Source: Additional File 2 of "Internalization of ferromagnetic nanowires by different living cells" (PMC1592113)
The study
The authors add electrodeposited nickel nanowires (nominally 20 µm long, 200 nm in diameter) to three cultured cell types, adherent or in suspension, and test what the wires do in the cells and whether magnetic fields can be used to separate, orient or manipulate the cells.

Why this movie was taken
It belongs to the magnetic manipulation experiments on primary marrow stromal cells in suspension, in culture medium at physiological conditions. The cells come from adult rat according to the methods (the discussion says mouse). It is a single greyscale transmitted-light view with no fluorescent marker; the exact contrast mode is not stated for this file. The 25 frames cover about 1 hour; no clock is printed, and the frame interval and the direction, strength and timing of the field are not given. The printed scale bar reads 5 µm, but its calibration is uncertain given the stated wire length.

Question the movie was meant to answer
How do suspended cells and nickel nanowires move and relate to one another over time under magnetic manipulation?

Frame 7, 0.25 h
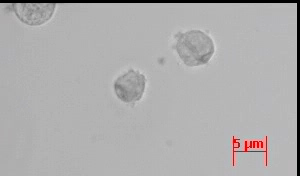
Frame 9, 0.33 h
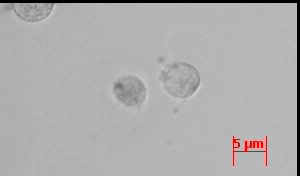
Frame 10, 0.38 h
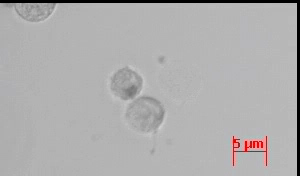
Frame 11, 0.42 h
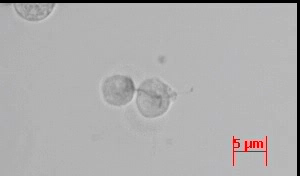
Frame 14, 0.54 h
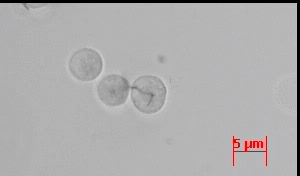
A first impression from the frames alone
The smaller cell's wire-bearing side turns to face the newcomer before the bridge appears. Seen: at 0.33 h the smaller cell's dark spot lies on the side away from its neighbour. At 0.38 h a broader dark patch lies beside the contact, and by 0.42 h a dark bridge runs from that side into the larger cell. The smaller cell also shifts away as the other arrives. Known: magnetised wires tend to turn so that opposite poles meet, and turning can occur without net approach. Inference: short-range wire-to-wire attraction may rotate and lock the cells after another force brings them together. This separates transport, which did not follow the line between cells, from docking, which may be magnetic. A mechanical roll on impact is the main alternative.

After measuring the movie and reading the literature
Dark wire-side patch at first cell contact
In the one encounter filmed, a floating cell's dark, presumably nickel-wire-bearing patch was on the far side for nine frames, then beside the neighbouring cell in the single frame where they first touched and one frame before a bridge was visible, but whether it is the same wire and what turned it are untested.

The tests that would establish a magnetic cause cannot be run here: there is one docking in the main movie, none in the other, no field record and no non-magnetic control. What follows concerns one pair of cells.

Nickel wires in or on a floating cell sit off-centre and appear dark. In 9 of 9 frames before contact the small cell's patch lay 151-180 degrees away from the partner's direction. In frame 10 a dark patch lay about 9 degrees from it. This jump survives 200 random measurement settings per frame, and drift and compression ghosts are too small to create it. A narrow dark bridge is measurable from frame 11, not in frame 10, and not beside a third cell. That much of the first reader's sequence is seen.

Several measurements narrow it. Frame 10 is already the docked separation, so facing coincides with contact and precedes only the visible bridge. Facing is not kept: the patch is about 35 degrees off by frame 11. The patch triples in integrated darkness between frames 9 and 10, so calling it the same wire is inference. The cell was not fully still beforehand, and had already turned about 39 degrees clockwise by frame 9. No distinct wire is resolved on the larger cell's facing side in frame 10, although that measure is insensitive.

The larger cell turned too. From frame 10 to 11 its tail and the patch turned 94 and 90 degrees while the cell axis turned 46; over the next interval all three turned 13-16 degrees. I infer tumbling followed by locking.

Wire-to-wire torque is possible but weakly favoured. My estimate of fast turning used the saturation moment, yet the paper's magnetization curve runs close to zero at zero field, so the unaided interaction may be much weaker. Even at saturation the partner's field in frame 9 is about 5% of Earth's for an assumed 16 micrometre cell, though above it on the doubtful printed scale. With an applied field, that field would dominate, and an experimenter turning it is a real rival. Rolling on contact is also open: the frame 8 to 9 turn fits its sense, the shortest 9 to 10 path does not, and 2.5 minutes hides whole turns. Chance tumbling and wire capture needs the fewest assumptions.

The paper reports bridging, not this turn. The nearest analogue opened is nickel-capped spheres pairing with caps inward in strong fields. What is left as new is one undersampled instance in cells, of modest interest.

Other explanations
1. Short-range wire-wire torque turns the cell, about 12%. For: facing at contact; bridge next frame. With the paper's saturation moment (1.6e-13 A m2) and an assumed 16 um cell, about 100 kT and 20 s per radian at frame 9 separation, fast enough. Against: that moment is the saturation value; the paper's magnetization curve passes close to zero at zero field (Fig 3; powder, random axes, perhaps one sweep), so zero-field torque may be far smaller. Even at saturation the partner's field is about 2.7 uT, 5% of Earth's, on this scale; on the printed, doubtful scale it is 71 uT. In an applied 10-100 mT field the wires are magnetised but the field dominates orientation. No wire pole is resolved on the larger cell's facing side in frame 10 (weak).
2. Experimenters turned the external field, about 15%. For: the paper says about 10 mT re-orients floating cells and labels this magnetic manipulation; patch and tail turn nearly equally from 10 to 11. Against: from 9 to 10 they do not (+131 or -229 against +19); the field is undocumented.
3. Contact roll or hydrodynamic drag alone, about 13%. For: the 8-to-9 turn is clockwise, the sense expected as the larger cell passes down the right side. Against: the shortest 9-to-10 path is anticlockwise (+131), though aliasing or out-of-plane turning could reverse this.
4. Different wire or refocused material, no turn of the original patch, about 5% alone. For: darkness triples. Against: the far-side spot disappears at the same time.
Percentages are judgement.

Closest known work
PMC1592113 (source, opened): reports bridging in this movie and field orientation of floating cells, not the turn.
PMC10833383 (opened, selected passages): nearest physical analogue. Silica spheres with a nickel cap align with a field and in stronger fields form doublets with caps between the particles. Same: eccentric ferromagnetic side lies inward in a pair. Differs: synthetic particles, ensemble X-ray scattering, applied field, no cells.
PMC6200781, PMC8224445 (not opened, search listings only): nickel nanowires for cell sorting; magnetic bead aggregation.
Left as new: one time-resolved instance in living cells of a patch at the contact one frame before a visible bridge, cause unknown. Nine title/abstract searches of open papers found no such description.

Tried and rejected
Stage drift and codec ghost as cause. Measurement choice as cause of the jump: it survives 200 random settings per frame. Facing before contact and stable facing: not supported. My earlier statement that the patch was nearly still before contact: narrowed, true of the darkest pixel only. My earlier use of the turning sense against a roll: weakened by the clockwise 8-to-9 turn. My earlier torque estimate: an upper bound, since it used the saturation moment. Visitor as a clean contact control: rejected, a bright halo remains. The gap analysis in a check failed by a code error and was redone in a check. Automatic blob search in the other movie merged objects, so it was judged by eye.

